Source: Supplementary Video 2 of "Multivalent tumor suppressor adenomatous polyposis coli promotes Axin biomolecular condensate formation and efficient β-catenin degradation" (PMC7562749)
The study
APC works with the scaffold protein Axin in the complex that targets β-catenin for degradation. The authors purify pieces of APC's intrinsically disordered region from E. coli, examine their behaviour in solution, and test them in a colorectal cancer cell line.

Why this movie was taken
Fragment 20R2-7 (residues 1351–2070) forms micrometre-sized spherical granules when salt is lowered, and the authors wanted to know their physical nature. This is one of two example FRAP (fluorescence recovery after photobleaching) recordings. No cells are present: 25 µM protein in 150 mM NaCl, imaged 30–60 min after mixing. About 5% of the protein carries a SNAP tag labelled with SNAP-Surface 549; grey level shows this labelled protein. One granule is in view. A laser bleaches an area of at most half the granule, after about 5 pre-bleach images. Spinning disk confocal, 63× objective, one image every 10 s, 100 frames (about 16.5 min). Scale bar 2 µm.

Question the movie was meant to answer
What happens to the fluorescence in the bleached area and the rest of the granule over time, and how fast?

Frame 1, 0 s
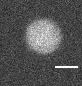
The granule is a dense assembly of many copies of a single protein, APC fragment 20R2-7, held together without Axin, β-catenin or any other cell component. In the cell, this disordered stretch of APC carries most of the 20-amino-acid repeats that bind β-catenin and the SAMP motifs that bind Axin, so it helps bring substrate and scaffold together in the destruction complex. A flexible chain with many weakly sticky sites can also bind copies of itself. Because the granules form when salt is lowered, charge-based contacts probably contribute.

Bleaching will destroy the dye on part of the granule while leaving the protein in place, so any later return of signal must come from unbleached molecules moving in. If the chains mix internally, the unbleached part should dim as the bleached part brightens; exchange with the solution would brighten the bleached part without that matching loss. A solid or arrested gel would keep the dark patch.

At present the granule is intact and unbleached. It is about 3 µm across and nearly round, with labelled protein spread evenly apart from pixel noise and strongly enriched over the surrounding solution. Roundness suggests surface tension shaped it as it formed, but a droplet that has since hardened would look the same.

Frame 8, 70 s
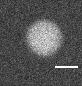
The granule holds steady: over these 70 s it keeps its diameter of about 3 µm, its round outline and its even distribution of labelled protein, apart from a slight drift of the whole body. It is neither visibly growing nor dissolving, so at this timescale gain and loss of 20R2-7 are roughly balanced or both very slow. Uniform brightness cannot tell these apart, because labelled chains trading places with labelled chains leave no trace; a droplet with rapid internal mixing and a set gel would look the same.

No bleached area is visible yet, although about five pre-bleach images were expected. The bleach probably comes slightly later; an earlier one that had already evened out should have left the whole granule dimmer, which I do not see. The steady signal also shows that routine imaging destroys little dye, giving a sound baseline for what follows.

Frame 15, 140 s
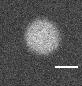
The granule does not visibly change its organisation: 20R2-7 remains packed into a nearly round body about 3 µm across, evenly labelled, and no dark patch appears. The assembly therefore keeps its size over more than two minutes, with no sign of net growth or dissolution. The labelled protein may be slightly dimmer by 140 s, but the change is small, spread over the whole granule and without a clear step. Slow dye loss from imaging or a small focus shift would explain it as well as any release of protein, so my earlier claim of a fully steady baseline should be held loosely.

My guess that the bleach would follow shortly after 70 s has not held up, since it is now well overdue. A bleach that filled in between images would require fast mixing, and should have left a lasting drop in the whole granule's signal, which I do not see. So far the frames cannot tell a liquid from a gel.

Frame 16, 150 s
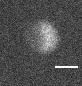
The granule now holds two populations of the same protein: the laser has destroyed the dye on nearly half of it, while the other half keeps its earlier brightness. The bleached half has fallen to about 30% of its former level on average, and lower still toward its outer edge. It remains visible as part of the granule, so its 20R2-7 chains are probably still there, dark but not lost.

The granule measures about 2.7 µm across the bleach, down from 2.9 µm, while its width along the border is unchanged. The dim, graded edge may hide part of its extent, although some real contraction of the bleached network is possible. The border between the halves spreads over nearly a micrometre. Scattered bleaching light and optical blur could produce this, as could the first labelled chains crossing over, so it is not yet evidence of mixing. Because the contrast survives, the chains did not mix fully between the bleach and this image, a delay of at most 10 s; slower liquid mixing and a gel both remain possible.

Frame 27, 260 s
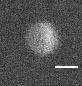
Working label is returning to the bleached half, so at least part of the 20R2-7 is mobile. That half climbs from about 30% of its pre-bleach level at 150 s to roughly 45% at 260 s, still less than half as bright as its neighbour. It brightens along its whole depth as a fairly flat step, with no bright rim, and the original border remains distinct. Simple diffusion from the bright half should instead fill a wedge, brightest next to the border.

The unbleached half has dimmed by only a few per cent, clearly less than its partner has gained. Internal mixing alone would balance the two, so some labelled chains probably enter from the solution; dye recovering from a dark state or a focus change could also add signal. A fully set, sealed gel no longer fits. If diffusion did most of the work, it would be near 0.001 µm²/s, probably tens of thousands of times slower than a free chain. My guess is that many weak contacts break and re-form along each chain. The granule is now slightly oval, about 2.65 µm across the bleach and 2.95 µm along it.

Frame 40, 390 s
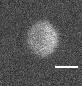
The bleached half keeps regaining labelled 20R2-7, but slowly: four minutes after the bleach it is still only about 55 to 60% as bright as the other half, so the granule is far from mixed. It is labelled out to its edge at a fairly even level, while the unbleached side still stands up as a distinct brighter region with its border in the original place. The difference between the halves has fallen by roughly 40 to 45% since the bleach, more slowly now than at first, as expected when diffusion evens out the steep parts first.

The unbleached half has lost less than a tenth of its post-bleach brightness, and imaging probably destroys part of that, so it cannot have supplied all the gain. Internal mixing and entry of fresh chains from solution therefore probably both contribute. The pace fits an effective diffusion coefficient near 0.001 µm²/s. The granule is lengthening along the border, to about 3.1 µm against 2.7 µm across it, so the body changes shape while its chains rearrange.

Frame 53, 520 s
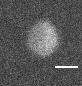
The bleached half continues to catch up at a gentle but real pace: six minutes after the bleach it is just over 60% as bright as the other half. Averaged over several images, the difference between the halves has fallen by about a fifth in the last two minutes, to just under half of its starting value. Single images vary enough to hide so small a step.

This pace is what uniform diffusion near 0.001 µm²/s would give, so there is no sudden arrest of the chains. The pattern fits less well: the bleached side is a nearly flat shelf beside a brighter region, where diffusion should by now have drawn one smooth slope across the granule. A mixture is one explanation, with some chains redistributing or entering from solution quickly and others held in longer-lived contacts, perhaps a partly gelled network. The unbleached half is now nearly a tenth dimmer than just after the bleach, part of it probably from imaging. The granule is still oval and slowly lengthening along the border.

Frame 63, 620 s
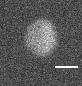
The two halves go on converging slowly. Nearly eight minutes after the bleach, the bleached half is about two-thirds as bright as the other. The change since 520 s is small, but it follows the same steady downward course in the difference; the ups and downs between neighbouring images are noise and not movement of chains.

Continued convergence shows that the remaining bright region is not locked in place, at least not all of it. Yet that region still sits on its original side with a visible border, while the bleached side stays flat, so a fraction of 20R2-7 chains probably exchanges much more slowly than the rest. The granule stays dimmer than before the bleach, as expected if bleached chains remain inside. Its total label is nevertheless higher than just after the bleach, despite dye loss from imaging, which again hints that fresh labelled chains enter from solution. The granule now measures about 3.2 µm along the border and 2.7 µm across it.

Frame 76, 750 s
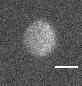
The granule is still unevenly labelled: ten minutes after the bleach, the bleached half is about 70% as bright as the other, and a little over a third of the original difference between them remains. The 20R2-7 chains continue to redistribute at much the same slow pace as in the previous minutes, now with a time constant of about 12 minutes.

The flat bleached side barely gains any more, and most of the convergence comes from dimming of the brighter half. That dimming may be chains leaving for the other half or for the solution, but steady dye loss from imaging would add to it. A slowly exchanging fraction on the unbleached side still fits the pattern better than uniform diffusion.

The granule is clearly oval, about 2.7 µm across the bleach and 3.2 µm along it. Its bleached edge is well labelled by now, so a dim edge cannot explain the shape. Either the laser altered the material, or the body slowly spreads along the border direction for another reason, such as contact with the glass.

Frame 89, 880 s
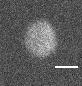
The 20R2-7 chains are still not fully mixed. Twelve minutes after the bleach, the formerly dark half is labelled to its edge but only about three-quarters as bright as the other half, so just under a third of the original difference persists. The difference keeps shrinking slowly, again mainly because the brighter half dims while the bleached side holds its level.

The bleached side forms a level shelf and the residual bright region stays where the unbleached half always was. Uniform diffusion at any single speed would have smoothed that step, so a sizeable slowly exchanging fraction, perhaps around a fifth of the chains, is a reasonable guess. It need not be permanently fixed, since the contrast has not levelled off.

The granule keeps its oval shape, about 2.7 by 3.2 µm. Its recovery therefore demonstrates molecular mobility but not flow of the whole body; a viscous liquid and a weak gel with short-lived contacts both remain possible.

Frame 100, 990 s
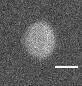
The bleached half ends at nearly 80% of the brightness of the other half, fourteen minutes after the bleach. About a quarter of the original difference remains and is still slowly shrinking, so the 20R2-7 chains have mixed substantially but not completely within this recording.

Over the whole recording the bleached half rose from about 30% to 60% of its pre-bleach level, and the other half fell by about a fifth. The gain exceeds the loss, and imaging probably explains much of the loss, so internal mixing alone does not account for the recovery; uptake of labelled chains from solution probably contributes. In other droplets, a dimming of the unbleached half beyond about 10% after correction for imaging is taken as the sign of preferential internal mixing (PMC9758202), and that correction cannot be made here with a single granule.

Contacts probably break and re-form fast enough for most chains to move, with a slower fraction left behind. The granule ends oval, so this movie does not show flow. The authors' fusion videos do show pairs merging and rounding up, which favours a viscous liquid. Such mobility could let Axin and β-catenin meet APC in similar assemblies, but nothing here tests that.

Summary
APC fragment 20R2-7 assembles into a dense granule about 3 µm across, with no other protein present. Many weak contacts along its disordered chains, probably partly charge-based, are the likely glue. Through 140 s the granule stayed round and evenly labelled. Between 140 and 150 s the laser destroyed the dye on nearly half of it, leaving that half at about 30% of its former brightness. Labelled chains then entered slowly: the bleached half reached about 45% of its pre-bleach level by 260 s, 55% by 390 s and 60% by the end, while the other half dimmed by about a fifth. The two halves never became equal; the ratio between them rose from 0.3 to nearly 0.8. Chains are therefore mobile, with an effective diffusion coefficient near 0.001 µm²/s if diffusion dominates, and a fraction appears slower. The granule also turned from round to oval after the bleach. Contacts that break and re-form suit this. The authors' fusion videos, where pairs merge and round up, favour a viscous liquid over a set gel.

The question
The bleached area recovers substantially but incompletely. The difference between the halves takes about 5.5 min to fall by half, and about a quarter of it remains 14 min after the bleach, still shrinking. Compare 140, 150, 390, 750 and 990 s. The rest of the granule dims, but less than the bleached half gains, and total label rises by about a fifth after the bleach. Internal mixing alone therefore does not explain the recovery; uptake from solution probably adds to it. The background also brightens slowly, so display rescaling could inflate the rise in total label, though not the ratio between the halves. The movie answers clearly that most protein is mobile over minutes. It leaves open how recovery divides between mixing and uptake, because there is no unbleached reference granule. Fifteen pre-bleach images appeared rather than five, so frame timing deserves checking.

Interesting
1. The granule changes from round (2.9 by 2.9 µm) to increasingly oval: it shortens to about 2.7 µm across the bleach at once, then lengthens along the border, to 3.1 µm at 390 s and 3.2 µm at 990 s. Bleaching might crosslink or shrink part of the network. Confidence that the shape changed is fairly high, but in the cause low. Test with z-stacks of bleached and mock-bleached granules.

2. The bleached side fills as a flat shelf, while a bright region persists on the unbleached side with its border in place. One diffusion speed would give a smooth slope. A slowly exchanging fraction, perhaps a fifth of the chains, together with faster redistribution or uptake fits better. Confidence is moderate. The fixed direction also argues against rotation. Test with longer recordings, different bleach sizes and granules of different age.

3. Uptake from solution may matter more than it looks. In the authors' companion FRAP video, total label in the bleached granule rises by nearly half after the bleach while its unbleached half dims only slightly, and an unbleached neighbour does not gain label. The missing bright rim does not rule out uptake, since spreading inside or optical blur could hide it. Reversible dye darkening is an alternative. Confidence is low to moderate. Test by bleaching whole granules, or by adding a second-colour fragment after assembly.

